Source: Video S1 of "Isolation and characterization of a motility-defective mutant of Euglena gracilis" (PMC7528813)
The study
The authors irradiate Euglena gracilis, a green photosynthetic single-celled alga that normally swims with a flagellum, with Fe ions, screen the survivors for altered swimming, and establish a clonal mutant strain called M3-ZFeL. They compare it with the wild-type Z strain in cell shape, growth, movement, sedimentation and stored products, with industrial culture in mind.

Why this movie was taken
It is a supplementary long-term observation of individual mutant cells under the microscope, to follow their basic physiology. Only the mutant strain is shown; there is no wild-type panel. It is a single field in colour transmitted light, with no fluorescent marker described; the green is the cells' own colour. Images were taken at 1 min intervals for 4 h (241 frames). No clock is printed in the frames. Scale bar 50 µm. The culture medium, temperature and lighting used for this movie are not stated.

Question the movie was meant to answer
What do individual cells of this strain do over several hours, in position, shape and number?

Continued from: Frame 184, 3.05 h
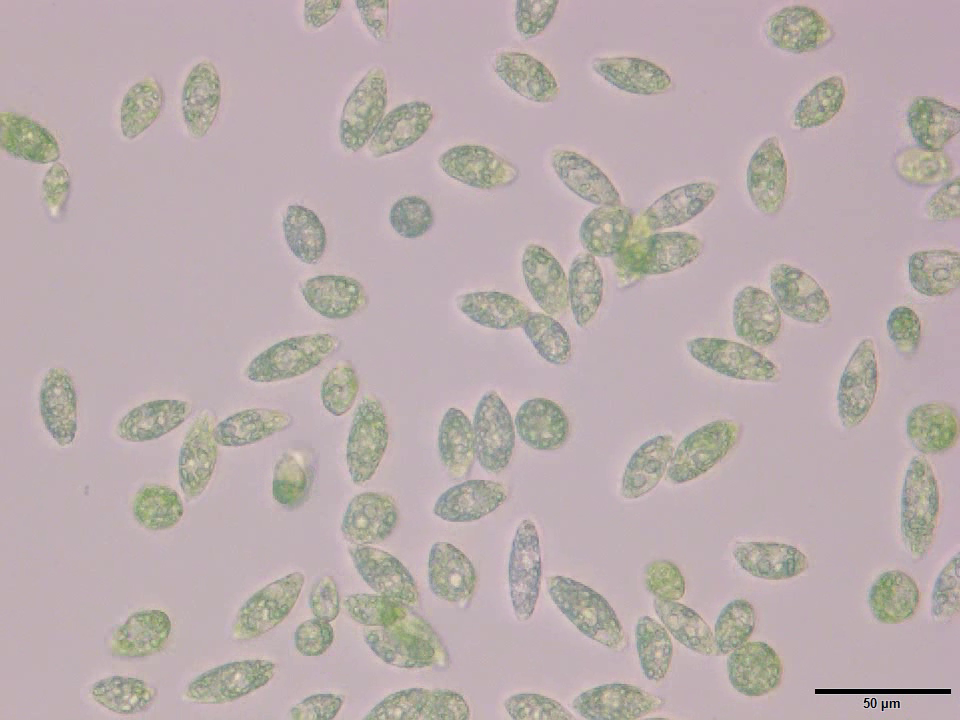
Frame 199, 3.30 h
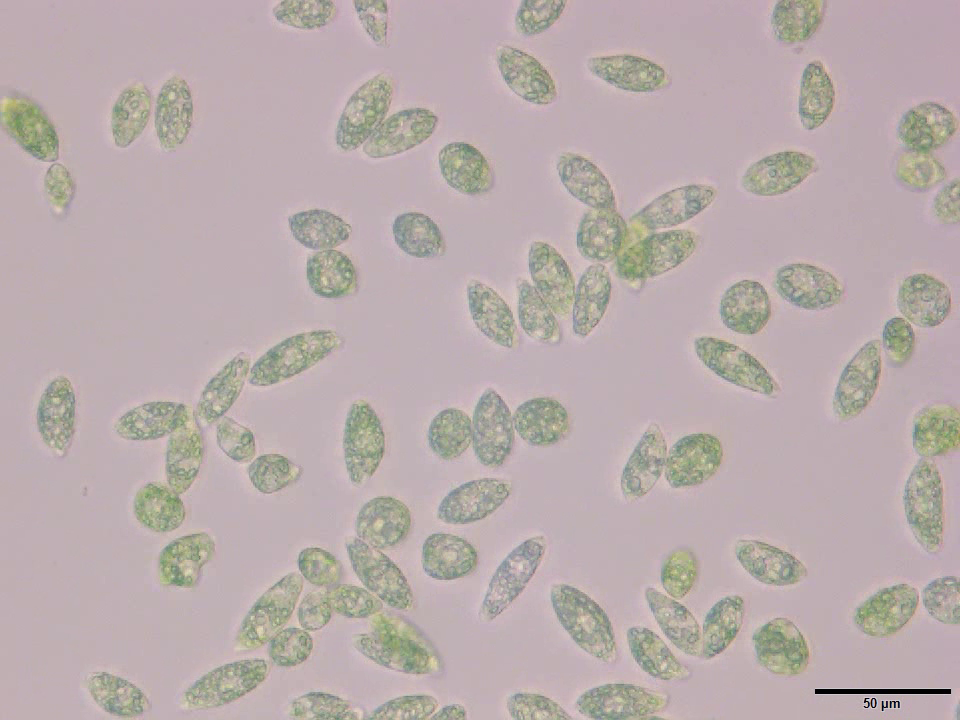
The lobed cell in the lower-left group has almost certainly divided. By 3.10 h it opens into two slim, pale bodies joined in a V, which swing end to end by 3.22 h and stay linked tip to tip at 3.27 h. This again fits lengthwise cleavage ending at a posterior bridge. By 3.30 h both daughters have shortened from roughly 24 to 17 µm and almost part, though final separation is not clear. Contraction and twisting probably strain the last link.

The small green cell tangles with them, then leaves, ending about 65 µm from its start against the paired small cells, which still touch.

A green cell farther down moves about 30 µm, rounds, then becomes notched. It could be entering division, but it has changed outline before without dividing.

The central trio's ball stays unfurrowed after more than an hour, while its left-hand neighbour rounds within about 2 minutes. Two other balls lengthen, confirming that rounding alone is a poor division marker.

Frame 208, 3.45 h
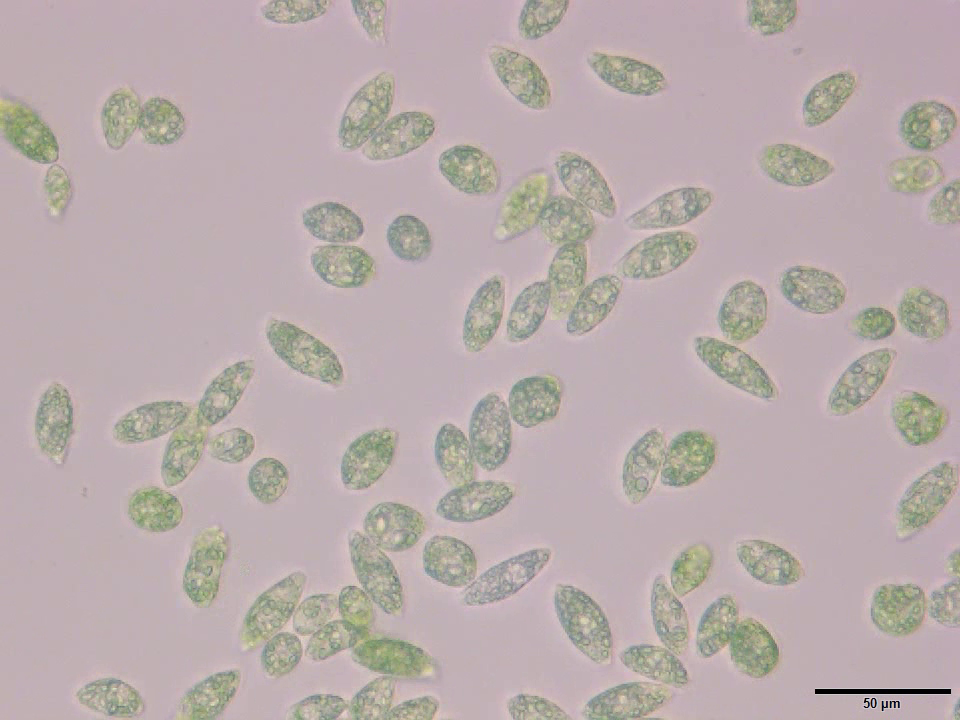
The division in the lower-left group now looks complete. Clear medium separates its daughters by 3.37 h, and they stay apart, one oval and one a small ball, so the posterior link has probably broken. The notched cell farther down is a counterexample: it lengthens by 3.35 h, rounds by 3.37 h and is long again at 3.45 h without splitting, so its notch was metaboly.

In the upper central cluster, a green, partly defocused cell crosses its neighbours and emerges about 45 µm away with its pale end outward. Its overlap suggests it climbs over them, although its propulsion remains unseen.

Pellicle changes are fast: a spindle in the upper-left pair becomes a ball between 3.43 and 3.45 h. Left of centre, a spindle swings through roughly 60° while extended, about half of it in that same short step. The central trio's left ball extends within about 2 minutes, while its right one turns briefly oval but stays compact and unfurrowed after some 75 minutes, making sustained contraction more likely than imminent division.

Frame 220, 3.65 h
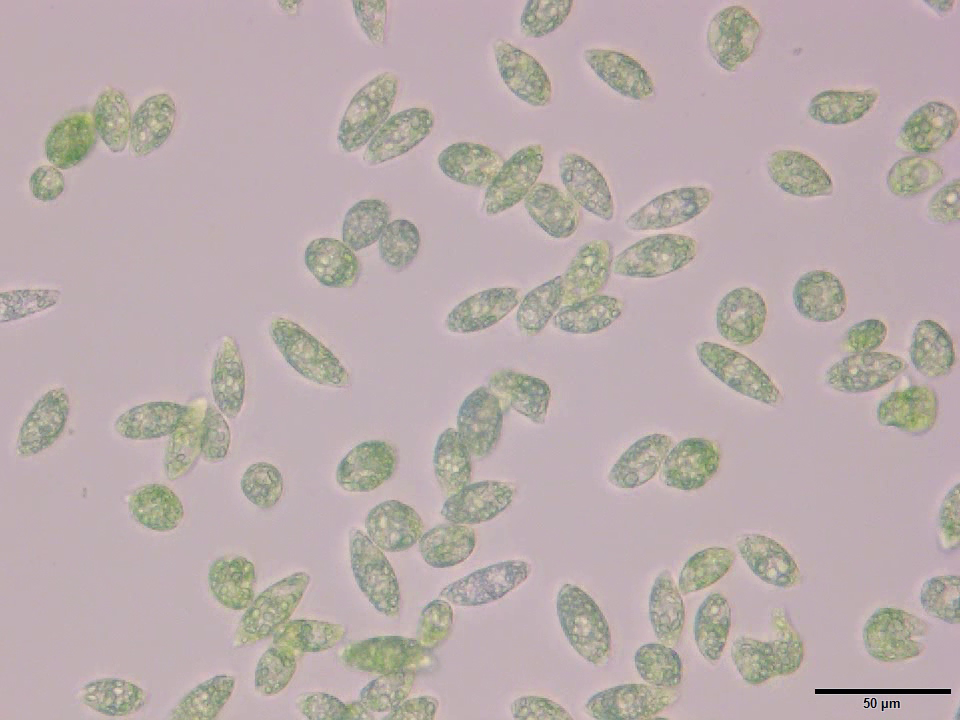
The central trio's long-lived ball is probably now dividing, so I was too quick to favour sustained contraction. It becomes pointed by 3.52 h, opens a deep cleft and curls into a horseshoe by 3.55 h, and is bent and angular at 3.65 h. The two confirmed divisions passed through similar shapes, and a cleft entering from one end fits lengthwise cleavage from the anterior. Two daughters cannot yet be seen. If it does divide, its roughly 80 round minutes were probably preparation, perhaps including mitosis, though no nucleus is resolved.

Two other cells need following. A large green cell at lower right stays round until 3.58 h, then spreads into two unequal lobes within about 4 minutes; a round cell near the right edge is notched at 3.65 h. Either could be cleaving, but an earlier notch proved to be metaboly.

Meanwhile, a small green cell, probably the earlier wanderer, seems to cross over a larger cell and emerges about 40 µm away by 3.52 h, as a ball.

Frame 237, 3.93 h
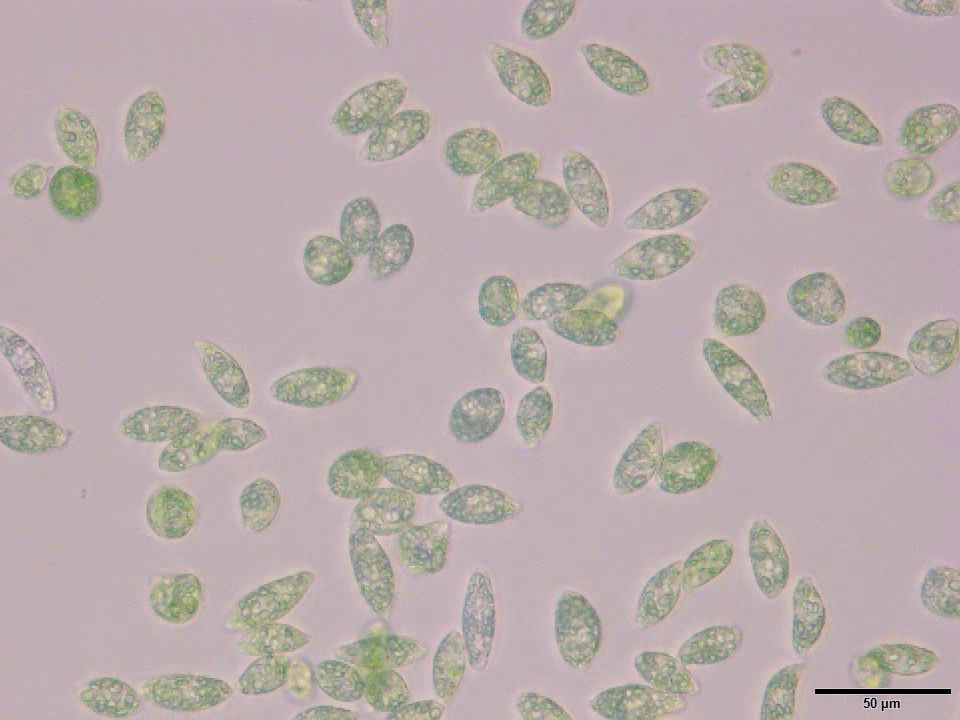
The central trio's long-lived ball has almost certainly divided, so its roughly 80 round minutes probably were preparation; wild-type *Euglena* also rounds up and stops changing shape before it cleaves [PMC8537169]. By 3.70 h its bent body resolves into a pale lobe and a narrower one; by 3.80 h these are two small cells. At 3.93 h they are spindles about 20 µm long, lying nearly tip to tip, so the last link may be intact or just broken.

The large lobed cell at lower right takes the same route faster: two end-to-end lobes at 3.75 h become two bodies by 3.83 h and spindles by 3.93 h. Its notched neighbour curls into a horseshoe and ends as a sharp spindle with a defocused pale lobe, probably mid-cleavage. A strongly green cell higher on the right edge arches at 3.75 h and pinches into two lobes joined at a waist by 3.80–3.85 h, but leaves the field by 3.92 h before any separation is seen. A rounded cell near the top right opens a deep cleft only by 3.93 h, making it the newest candidate.

Non-dividing cells keep squirming: a spindle left of centre swings well past a right angle while extended, and the small green wanderer loops and rounds briefly.

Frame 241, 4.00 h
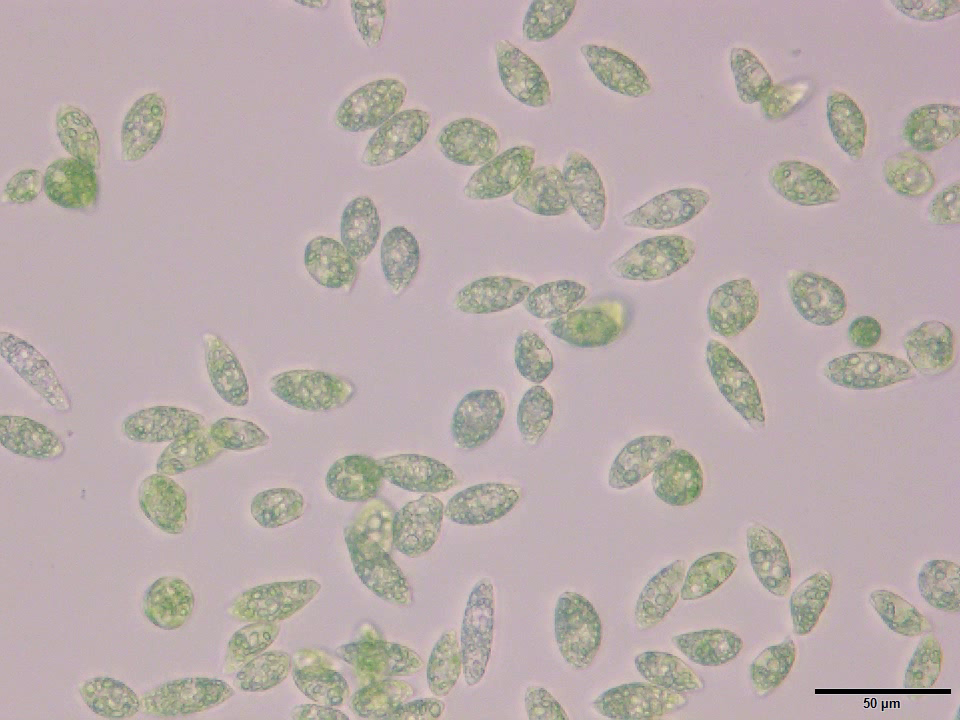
The two late candidates have almost certainly divided, though their last links may remain. The deeply cleft cell near the top right opens into two lobes by 3.95 h, forms a V by 3.97 h, then twists; at 4.00 h its probable daughters still touch, one lifted out of focus. The notched cell at lower right resolves into two end-to-end bodies by 3.95 h, now spindles lying nearly tip to tip. The central trio's daughters also remain close, so separating can take longer than the final opening.

Metaboly continues beside division: the ball next to that trio becomes a spindle by 3.95 h, while a green cell at lower left extends, pivots and rounds up almost where it began.

Over four hours, these cells squirmed, crawled and divided, with no sustained normal swimming seen. Of nine cells seen to cleave, four did so in the first three and a quarter hours and five in the last half hour, perhaps partly synchronized, but the sample is small. Without wild type or resolved flagella, the movie cannot assign the poor swimming to a flagellar defect.

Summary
*Euglena gracilis* is shaped by its pellicle, whose microtubule-backed protein strips can slide and so let a cell lengthen, round up or bend. Over four hours these mutant cells used that flexibility constantly but did not swim normally. Most stayed near their neighbours, turning in place; a few crawled in bouts, including one trip of about 85 µm between 1.42 and 1.65 h. Individual cells switched between ball and spindle within one to a few minutes, independently of one another.

Division ran alongside. A cell cleft, curled into a horseshoe, opened into a V and ended as daughters joined tip to tip, as expected for lengthwise cleavage from the anterior. Nine cells were seen to cleave: a small one left of centre by 0.75 h, an upper-central one parted by 1.37 h, one near the top drawn out to a thin bridge at 2.13 h, one in the lower-left group parted by 3.37–3.45 h, and five after 3.5 h. Of these five, the central trio's cell had been round for about 80 minutes, and one left the field while still joined. Some late sisters may still be linked.

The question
The movie answers partly. Position: most cells move little, with slow, uneven crawling in a minority and no sustained swimming at one-minute sampling (0.25, 1.65 and 2.47 h). Shape: clearly, pellicle contraction is frequent and reversible (2.02–2.15 h). Number: individual cells do multiply, most clearly at 0.67–0.82 h, 1.02–1.37 h, 1.85–2.13 h, 2.83–3.45 h and 3.52–4.00 h, but cells cross the field edges, so a field count would not give a growth rate. Brief swimming bouts could be missed between frames. Without wild type or visible flagella, the movie cannot show that these behaviours are mutant-specific or explain the poor swimming.

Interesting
1. Round cells rise from about 10% of measurable cells before 2.4 h to about 24% between 2.5 and 3.8 h, and five of nine cleavages follow 3.5 h. This could be partial cell-cycle synchrony, since *Euglena* gates division by its clock and light cycle [PMC8309271] and must round up to divide [PMC8537169], or contraction under the microscope light. Confidence is good for the trend, low for its cause. Testing: score roundness and DNA content under different light schedules, including dim far-red imaging.

2. Only some cells crawl far, with the pale end leading in several trips; one cell accounts for most of the long moves up to 1.85 h. Clonal cells may differ in physiological state, and either metaboly or a short, weak flagellum may propel them. Confidence is moderate for the leading end, low for the mechanism. Testing: high-speed phase imaging, flagellar tubulin staining and tracking through the cell cycle.

3. Some sisters stay together very long. The two small daughters formed by 0.75 h move as a unit until at least 3.3 h, often with pale tips outward and inner ends together. A large chlorophyll-rich cell and a small pale one at upper left also touch tip to tip until about 3.5 h and remain close. Delayed breakage of the posterior link, or adhesion, could explain both. Confidence is good that the first pair are sisters, low for a persisting link. Testing: lineage imaging with membrane staining, or electron microscopy of the junction.

